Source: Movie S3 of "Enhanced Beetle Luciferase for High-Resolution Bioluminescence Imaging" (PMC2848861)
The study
The authors adapted the green-emitting luciferase of a Brazilian click beetle for expression in mammalian cells (ELuc) and test it as a light-emitting reporter in living cells and tissues, alongside firefly luciferase.

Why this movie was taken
To try time-lapse bioluminescence imaging of a protein inside cells. Mouse NIH3T3 fibroblasts were transiently transfected with ELuc, its peroxisome targeting signal removed, fused to mouse importin α, a nuclear transport protein, under the CMV promoter. The light comes only from the luciferase acting on D-luciferin in the medium, with no excitation light; brighter grey means more light from the fusion protein. No separate marker labels the nucleus or cell outline. Single panel, luminescence microscope with CCD camera, 40× objective, 37°C, 3 min exposure every 4 min. The printed number is minutes, from 0 to 164 (the caption says 112 min); zero is well after recording began. No scale bar in the frames seen.

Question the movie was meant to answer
Where in the cells is the light from the fusion protein, and does its distribution change over time?

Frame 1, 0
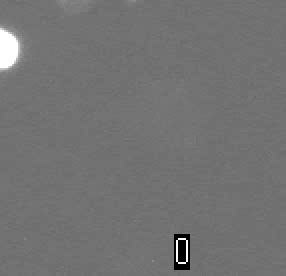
Importin α is the cell's adaptor for nuclear import: it grips the nuclear localisation signal of a cargo, pairs with importin β to pass the nuclear pore, releases its load when RanGTP binds importin β inside, and is returned to the cytoplasm by the exporter CAS. Because it shuttles, its steady-state location reflects the balance of import, export and retention. In these mouse fibroblasts importin α carries ELuc, stripped of its peroxisome signal so that the carrier should decide where the enzyme goes. ELuc emits light as it oxidises luciferin using ATP and oxygen, so brightness depends on cell chemistry as well as on how much fusion protein is present. The movie asks where the fusion sits and whether that changes.

At minute 0 expression is very uneven, as expected from transient transfection. One cell cut off by the field's edge emits strongly, but its light saturates the display, so nucleus and cytoplasm cannot be told apart. One or two sources at another edge glow weakly. In the middle of the field one fibroblast is only just above background, a barely visible haze, so it has only started to make detectable fusion protein; other cells there are either untransfected or still too dim to detect. No localisation can be read yet.

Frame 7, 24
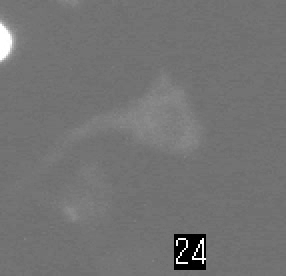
Two neighbouring fibroblasts in the middle of the field are accumulating detectable fusion protein. The central cell, only a haze at minute 0, brightens in every frame, and the one beside its tail becomes detectable by about minute 8 to 12. The edge cells do not brighten in step, which argues against a general rise in luciferin or oxygen. New synthesis from the CMV promoter is the likelier cause. Such similar timing could mean sister cells that received plasmid at a recent division, but no division is seen.

In the central cell the fusion fills the body and the long, curved process, so much of it is cytoplasmic, where ribosomes make it. A dimmer, elongated patch in the body, with about half the light of the brightest cytoplasm, may be the nucleus, not yet loaded; without a nuclear marker this is tentative, and a thin part of the cell would look similar. The tail's apparent lengthening may be mostly light crossing the detection threshold. The second cell has a small brighter patch at one end, perhaps a thicker region. The strongly emitting cell shifts further out of view.

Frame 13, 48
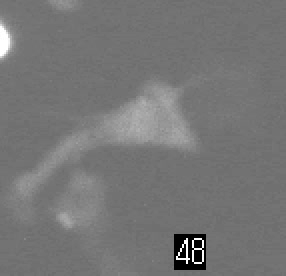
Both central fibroblasts keep accumulating active fusion protein, brightening steadily frame by frame, and the central cell is also reshaping itself. Its body margin facing the second cell pulls inward into a concave arc even as light rises, so this is real movement, probably actomyosin tension between adhesions. Its long process acquires a swollen end with a faint fan. Detection alone could reveal such a faint sheet, but the swollen end suggests cytoplasm has moved into it.

The fusion remains plentiful in cytoplasm. The dim patch persists, shifting with the narrowing body and still about a third dimmer than the body's brightest region at 48. That brightest region lies beside it, toward the long process, and has done since about 24, so it is not simply the dim patch filling by nuclear import. Either the patch is an unloaded nucleus next to thick perinuclear cytoplasm, or it is a thin part of the cell and the nucleus already lies under the bright region.

The second cell keeps its bright end patch and shows a faint process. By 44 to 48 a third fibroblast becomes barely detectable beyond the central cell, its curved margin touching the central cell's upper corner. The weak edge source has also brightened, partly perhaps by moving into view, which weakens my earlier argument against a shared rise in luciferin; the saturated cell cannot test it.

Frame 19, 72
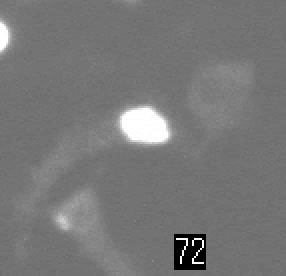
The central fibroblast abruptly shifts its importin α fusion from the cytoplasm into a compact oval domain, probably the nucleus. The region of the coming oval begins to outpace the rest of the cell at about 52, and a bright centre is clear by 56, intense by 60 and saturated by 64, while the body's corners and long process dim through 72. By then the light left outside the oval is only about a fifth of what the whole cell gave at 56. The neighbours do not dim, so this is real depletion. Rounding before division could also concentrate light, but the process stays broad and faint cytoplasm persists, favouring nuclear accumulation in a spread cell. The oval grows where the body was already brightest and reaches the earlier dim patch only at its margin, so that patch was probably not the whole nucleus.

Importin α probably now enters faster than CAS exports it, or is retained inside. In HeLa cells, peroxide collapses the Ran gradient and makes a fluorescent importin α mostly nuclear (PMC9857240), and heat shock retains importin α in nuclei and slows its exit (PMC3694919); the trigger here is unknown. Since the neighbours do not follow, it acts in this cell alone.

The third fibroblast is now clear beyond the central cell, with a dim centre consistent with mainly cytoplasmic fusion. The second cell narrows and shows a longer process.

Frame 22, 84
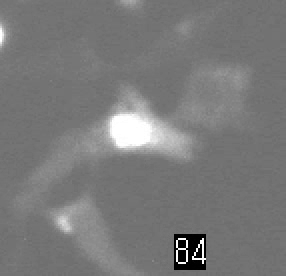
The central fibroblast starts returning its importin α fusion to the cytoplasm, so the nuclear trapping appears reversible. The compact domain barely changes through 76. By 80 the cytoplasm facing the third cell glows, brightest beside the domain, and by 84 that arm, a peak on the upper body and the long process are all brighter. The saturated area shrinks and shifts toward the long process, which suits loss from the nucleus, although saturation hides how much remains.

Restored RanGTP-dependent export through CAS could do this, with slowed import or fresh synthesis contributing. Contraction and respreading remain possible, and some contracted cytoplasm may have enlarged the domain at 72. However, the arm appears near full length by 80 and then mainly brightens, favouring refilling of an existing arm.

The third cell keeps a dim centre inside a brighter rim, so its fusion still looks mainly cytoplasmic. A faint process with a bright spot emerges beyond it, probably from another weakly expressing cell.

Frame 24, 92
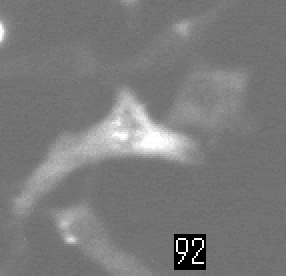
The central fibroblast rapidly empties its compact domain, and the importin α fusion spreads back through the cytoplasm. By 88 the domain has an uneven edge and its brightest light extends into the arm facing the third cell. By 92 the oval is gone, leaving irregular bright patches at its old site and a larger one at the arm's base, while the long process brightens to its tip. Between 76 and 92 light outside the saturated domain rises about three times faster than the whole cell accumulated light before 56, so new synthesis at that rate could not refill the cytoplasm and the domain probably supplied most of it. The cell's visible light at 92 is close to what steady accumulation since 56 would predict, as expected if the saturated oval had been hiding it.

Renewed CAS export fits, as would a leak through a ruptured nuclear envelope. However, the breakup into patches weakens the nuclear reading: respreading of a contracted, thickened body could also explain it, with the patches as thicker cytoplasm. The dark gaps may be vacuoles or organelles excluding the fusion; no nuclear outline is clear.

The second cell's end patch stretches and then splits into two spots along its margin, resembling local thickenings or aggregates. The third cell's dim centre sharpens, supporting cytoplasmic fusion there.

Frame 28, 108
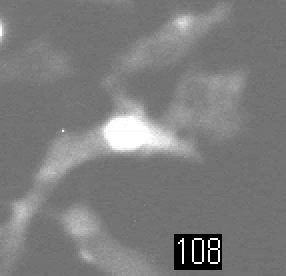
The central fibroblast cycles its importin α fusion a second time: it first clears a domain in the body, then abruptly refills it. Between 92 and 100 the scattered patches smooth out, leaving a dim area beside the bright cytoplasm at the arm's base. By 104 that area has filled in, and by 108 a saturated oval covers it, while the long process and arm dim.

A compartment that excludes the fusion and then concentrates it is best explained as the nucleus, so one of the dark gaps I called vacuoles at 92 was probably the emptied nucleus. A switch within about 4 minutes is too fast for new synthesis and suggests import outrunning CAS export, or retention inside. Some contraction may contribute, since the arm and upper peak narrow, but the processes stay extended. What triggers the repeat is unknown.

The third cell keeps its dim centre, so the switch is not shared. The second cell's end becomes a rounded glow, either thickening or early nuclear loading. The spindle-shaped cell beyond brightens gradually, consistent with accumulating fusion.

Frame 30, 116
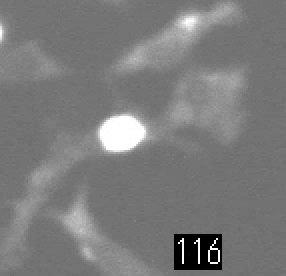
The central fibroblast completes its second shift of importin α into the probable nucleus, stripping most of the fusion from its cytoplasm. By 112 the arm and upper peak have faded around a sharply bounded oval, and by 116 both are close to background. The long process dims too but keeps its course and more of its light, which fits depletion by import better than wholesale contraction. Fusion there may simply have farther to diffuse before import captures it. Saturation hides whether the oval is still gaining protein. Two similar episodes in one cell favour a reversible change in import, export or retention over nuclear rupture, though the trigger remains unknown.

The second cell's rounded end becomes angular and extends thin processes, so my suggestion of early nuclear loading there now looks less likely than cytoplasm in a reshaping cell margin. The spindle-shaped cell continues to brighten along its body, while the third cell stays diffuse, so neither shares the switch.

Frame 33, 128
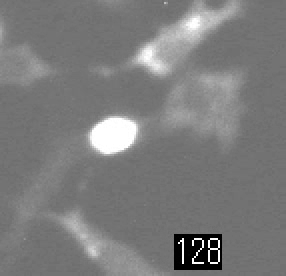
The central fibroblast continues to draw its importin α fusion out of the long process while the probable nucleus stays loaded. The process loses about 60% of its light between 116 and 128, nearly to background at its far end, but its course remains visible. It lost a similar share between 64 and 76, after the first loading, so in both episodes the distant process drains later than the arm. Fusion far from the nucleus must diffuse back before import captures it; because free diffusion along such a process should take only minutes, hindered mobility or thinning of the process probably adds to the delay. The oval keeps its size while shifting and tilting toward the process, as a nucleus carried within a moving cell might. Its saturation hides any further gain or early loss.

The spindle-shaped cell pulls in its end nearest the central cell, which becomes a bright, concave margin by 128, leaving a faint strand with a bead, probably a retraction fibre. Its total light also rises by about half, so synthesis continues, but contraction thickening the cytoplasm explains the brighter end better than synthesis alone. The second cell similarly withdraws its upward process, leaving a faint remnant. The third cell keeps its dim centre, so nuclear trapping still appears confined to the central cell.

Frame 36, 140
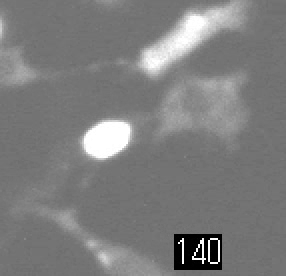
The spindle-shaped cell is now concentrating its importin α fusion along the middle of its body, where a dimmer stretch between two bright ends had persisted. That stretch brightens modestly through 136, then rises sharply to near saturation by 140. The central cell's dim area filled in a similar way before its second nuclear loading, so nuclear import may be starting here. However, the body also narrows and its far end does not clearly dim, so contraction thickening the cytoplasm, with some synthesis, could explain it too. My statement that trapping is confined to the central cell is therefore less secure.

In the central cell the probable nucleus stays loaded and drifts slightly toward the long process, which keeps fading. Capture of late-arriving fusion still fits, though thinning may contribute.

The cell at the edge of the field pulls back its pointed end as a beaded strand spans the gap to the spindle-shaped cell, probably a retraction fibre. The third cell keeps its dim centre.

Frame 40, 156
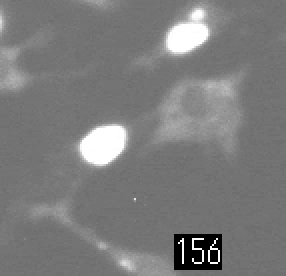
The spindle-shaped cell now loads its importin α fusion into what is probably its nucleus, the same switch the central cell made twice. By 144 its mid-body is saturated, and by 148 a sharply bounded oval stands out as cytoplasm on both sides dims, falling near background by 156. Faint processes persist on either side, so import outrunning CAS export, or nuclear retention, fits better than the contraction I allowed at 140. Trapping is therefore not confined to the central cell.

A bright spot beside the oval shrinks but resists draining. It occupies the site of the earlier bright end patch, so it is perhaps aggregated fusion or thick cytoplasm, less likely a nuclear bleb.

The central cell's nucleus stays loaded, while the third cell's dim, rounded centre becomes clearer within its cytoplasm. The two switching cells each had more light when they began loading than the third has now, so high fusion levels may favour trapping. Level alone is not enough, because the central cell released its first load while carrying nearly twice the light at which that loading began; shared stress with different thresholds is also possible. The third cell pushes out two thin processes from its underside by 144 to 148 and has largely withdrawn them by 156. Meanwhile the beaded strand breaks up and the edge cell extends a new process.

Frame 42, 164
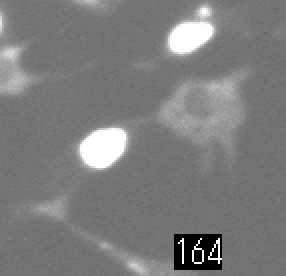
The two brightly expressing fibroblasts keep their importin α fusion trapped in what are probably their nuclei, with no sign of release. Both ovals stay saturated and sharply bounded, and the spindle-shaped cell's remaining cytoplasm fades further. The central cell has now held this second load for almost an hour, whereas it began releasing the first after about 20 minutes, so the state is reversible but has no fixed duration. The spindle cell's bright spot persists beside its oval, now more distinctly separate, favouring aggregated fusion or a pocket of cytoplasm over a nuclear bleb.

The third cell still excludes the fusion from its probable nucleus while actively reshaping. Its corner nearest the central cell withdraws by 160, leaving a fine strand toward the central cell, and two processes again extend from its underside, probably actin-driven protrusion with contraction elsewhere. Any shared stress has therefore not stopped its movement or switched its localisation. The edge cell loses its recent broad process while its body brightens sharply, which fits retraction thickening the cytoplasm. The second cell's visible end has thinned to a beaded strand with a small spread tip, and most of its body is near or beyond the field's edge, so its nucleus can no longer be judged.

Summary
Importin α carries proteins bearing a nuclear localisation signal into the nucleus with importin β, and CAS with RanGTP exports it again. Its location therefore reports the balance of import, export and retention. Expression begins unevenly: the central fibroblast is barely detectable at minute 0 and fills with cytoplasmic fusion through 48. Between 52 and 72 most of its detectable fusion concentrates in a compact oval, probably the nucleus. From 80 to 92 the fusion returns to the cytoplasm, and a dim central area follows by 100. A second loading starts at 104. Its arm drains by 116, its long process more slowly, and the oval stays loaded through 164. The spindle-shaped cell makes the same switch at 140–148 and also stays loaded. The third cell, barely visible by 44–48, keeps a dim centre once this can be resolved, by about 72, to the end. The second cell reshapes without clear nuclear loading, but its body ends near or beyond the field's edge. Cells thus switch independently, for reasons the movie does not reveal.

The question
The movie answers partly. The fusion's light occurs in the cytoplasm and in what is probably the nucleus, and its distribution clearly changes. The third cell at 164 shows exclusion from a rounded centre. The central cell at 72, 108 and 128, with its reversal at 80–92, shows repeated concentration and release; the spindle-shaped cell at 140–156 repeats the loading. Dimming cytoplasm supports relocation over synthesis alone, as does the refilling at 76–92, about three times faster than the cell's earlier accumulation. Without a nuclear marker, the compartment is inferred, and contraction may contribute. The first oval formed beside the early dim patch rather than over it, whereas the second covered the area that had dimmed by 100, so the nuclear reading is stronger for the second. Saturation hides how much the ovals hold, and light also depends on local luciferin, ATP and oxygen. Mechanism and cause remain unanswered.

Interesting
1. The central cell loads, releases and reloads, holding its second load longer. This could reflect repeated stress weakening the Ran gradient, as peroxide does in HeLa cells while importin α becomes mostly nuclear (PMC9857240). I am fairly confident of the cycling, not the cause. Image Ran and a nuclear marker alongside unsaturated ELuc, and apply mild oxidant or CAS depletion.

2. The brighter central and spindle-shaped cells switch, while the dimmer third cell does not. Overexpression might overload export, or sensitivity might differ. A simple threshold does not suffice, because the central cell released its first load while carrying nearly twice the light at which loading began. Confidence is low with so few cells. Vary promoter strength and compare ELuc alone, transport-defective importin α and reduced luciferin.

3. Reshaping precedes loading: the central cell's margin becomes concave by 48, and the spindle-shaped cell's end retracts by 128. Tension on the nucleus might favour import, since force on nuclei shifts other cargoes into or out of them (PMC7614780), but the third cell also retracts without loading, so confidence is very low. Inhibit myosin II or stretch cells while tracking nuclear fusion.

